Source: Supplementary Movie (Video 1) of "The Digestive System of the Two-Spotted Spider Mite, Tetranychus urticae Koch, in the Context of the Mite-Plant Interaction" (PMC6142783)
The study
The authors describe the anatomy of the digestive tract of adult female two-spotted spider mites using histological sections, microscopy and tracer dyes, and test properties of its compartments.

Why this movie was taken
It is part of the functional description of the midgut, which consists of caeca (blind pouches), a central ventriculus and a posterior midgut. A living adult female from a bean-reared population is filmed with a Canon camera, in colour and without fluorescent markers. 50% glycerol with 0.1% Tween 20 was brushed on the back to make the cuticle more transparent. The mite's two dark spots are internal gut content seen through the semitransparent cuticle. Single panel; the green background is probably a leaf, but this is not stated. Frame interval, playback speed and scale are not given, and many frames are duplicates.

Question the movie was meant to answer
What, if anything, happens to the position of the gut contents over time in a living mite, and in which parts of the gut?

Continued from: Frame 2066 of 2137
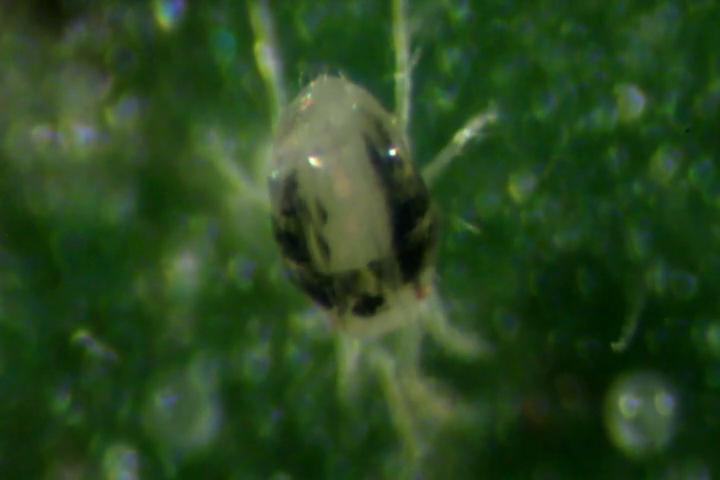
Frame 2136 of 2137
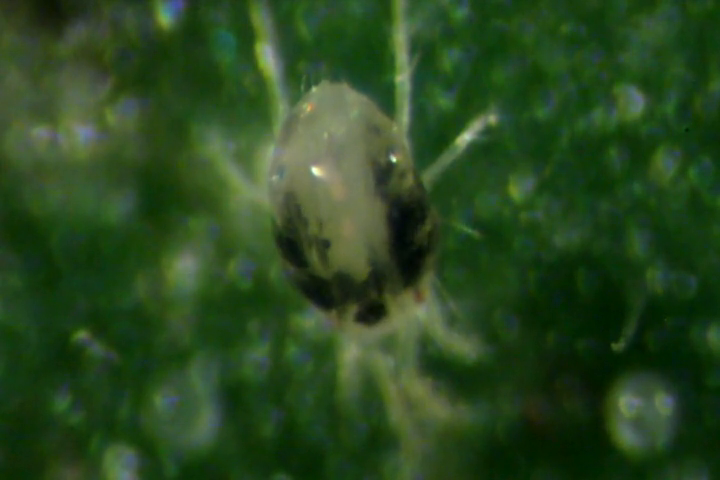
The eye-side caecum runs one last emptying wave, and the opposite caecum also draws its contents headward, so the ventricular front receives from both sides. The front's pale gap fills first, while the eye-side column is still long and the opposite inner lobes move headward, so the first load probably came from the opposite caecum. The eye-side tip then clears and its contents bunch into a dense mass at mid-body, as the opposite mid-flank also pales. Afterwards, patchy material returns rearward along both caeca while the front stays a broad band, which suggests both walls have begun to relax before the front has discharged.

The body moves slightly headward on planted legs, too little to explain these transfers. Near-simultaneous emptying again argues against obligatory alternation; loosely coordinated contractions around a shared front reservoir fit better, though the muscles themselves are not visible. The rear midline remains pale to the end, so the movie shows repeated mixing between caeca and ventriculus, but no visible delivery to the posterior midgut.

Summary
The mite's midgut keeps leaf-derived food and probably free digestive cells in connected chambers, and moves them back and forth. Two lateral caeca open toward the front of the ventriculus, which acts as both passage and reservoir. Times are frame numbers, since the real interval is unknown.

Contents begin along both flanks (1). The eye-side caecum then empties in eight large waves, at about 160, 480, 690, 965, 1225, 1475, 1780 and 2060, refilling at least partly after each. The waves recur every 220–320 frames, about 270 on average, so the process is roughly rhythmic. In the first seven, the front darkens or passes material and the opposite caecum's inner part gains, sometimes briefly, then loses it by or during the next full eye-side refill. In the last, the opposite caecum has already filled while the mite tilts, and both sides then empty almost together. Between waves, the front and each caecum trade smaller volumes (396, 1476), and the opposite caecum sometimes fills its own tip. Reciprocal exchange is thus the usual pattern in large waves, but not obligatory. Wall contraction probably drives the flow, but no muscle is visible. The mite never walks, though its body leans and turns several times.

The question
Yes, gut contents change position repeatedly and reversibly in the living mite. The movement is in both caeca, most strongly along the eye-side inner column, and in the front of the ventriculus. The clearest comparison is the long eye-side column at 446 against its shortened form and broad ventricular band just after 501; intervals 151–186 and 186–296 show the order of transfer. The movie answers clearly that contents move and mix between caeca and ventriculus. It answers only partly for the whole midgut: no dark material visibly reaches the rear midline. That fits published tracer work, in which large molecules stay in the caeca while a small dye reaches the posterior midgut (PMC9427735), but clear fluid crossing would be invisible here. Real rates and the driving muscles cannot be determined.

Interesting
First, all eight large emptying waves start at the eye-side caecum's blind tip and run headward, at roughly regular intervals. This could mean a pacemaker at the tip, perhaps triggered by stretch. I am fairly sure of the order and the rhythm, unsure of the cause. In ticks, a kinin peptide evokes peristaltic waves along isolated caeca, whose walls carry circular and longitudinal muscle (PMC11091117). Calibrated imaging of several mites, plus muscle staining of the caecal wall, would test whether something similar acts here.

Second, outer clumps at the eye-side mid-flank barely change while the inner column beside them fills and empties (396–811), yet the opposite outer flank changes almost as much as its inner part. The steady clumps may be digestive cells still attached to the epithelium, or folds that trap food, although very dark material could also hide changes. My confidence is moderate for the pattern, low for the identity. Tracer feeding with live optical sectioning, then histology of the same mite, could distinguish these.

Third, the pale central strip yields as the eye-side column swells (296, 811) yet never darkens. The posterior midgut runs along the dorsal midline, contains guanine pellets, and is separated from the caeca by a wall of large cells (PMC9427735), so the strip may be that chamber, kept pale because dark cells and large material are held back; ovary or a developing egg beneath may add to it. This is a guess. Watching a small dye and a large tracer together in a live mite, with sections afterwards, would show whether caecal mixing presses small molecules across that wall.

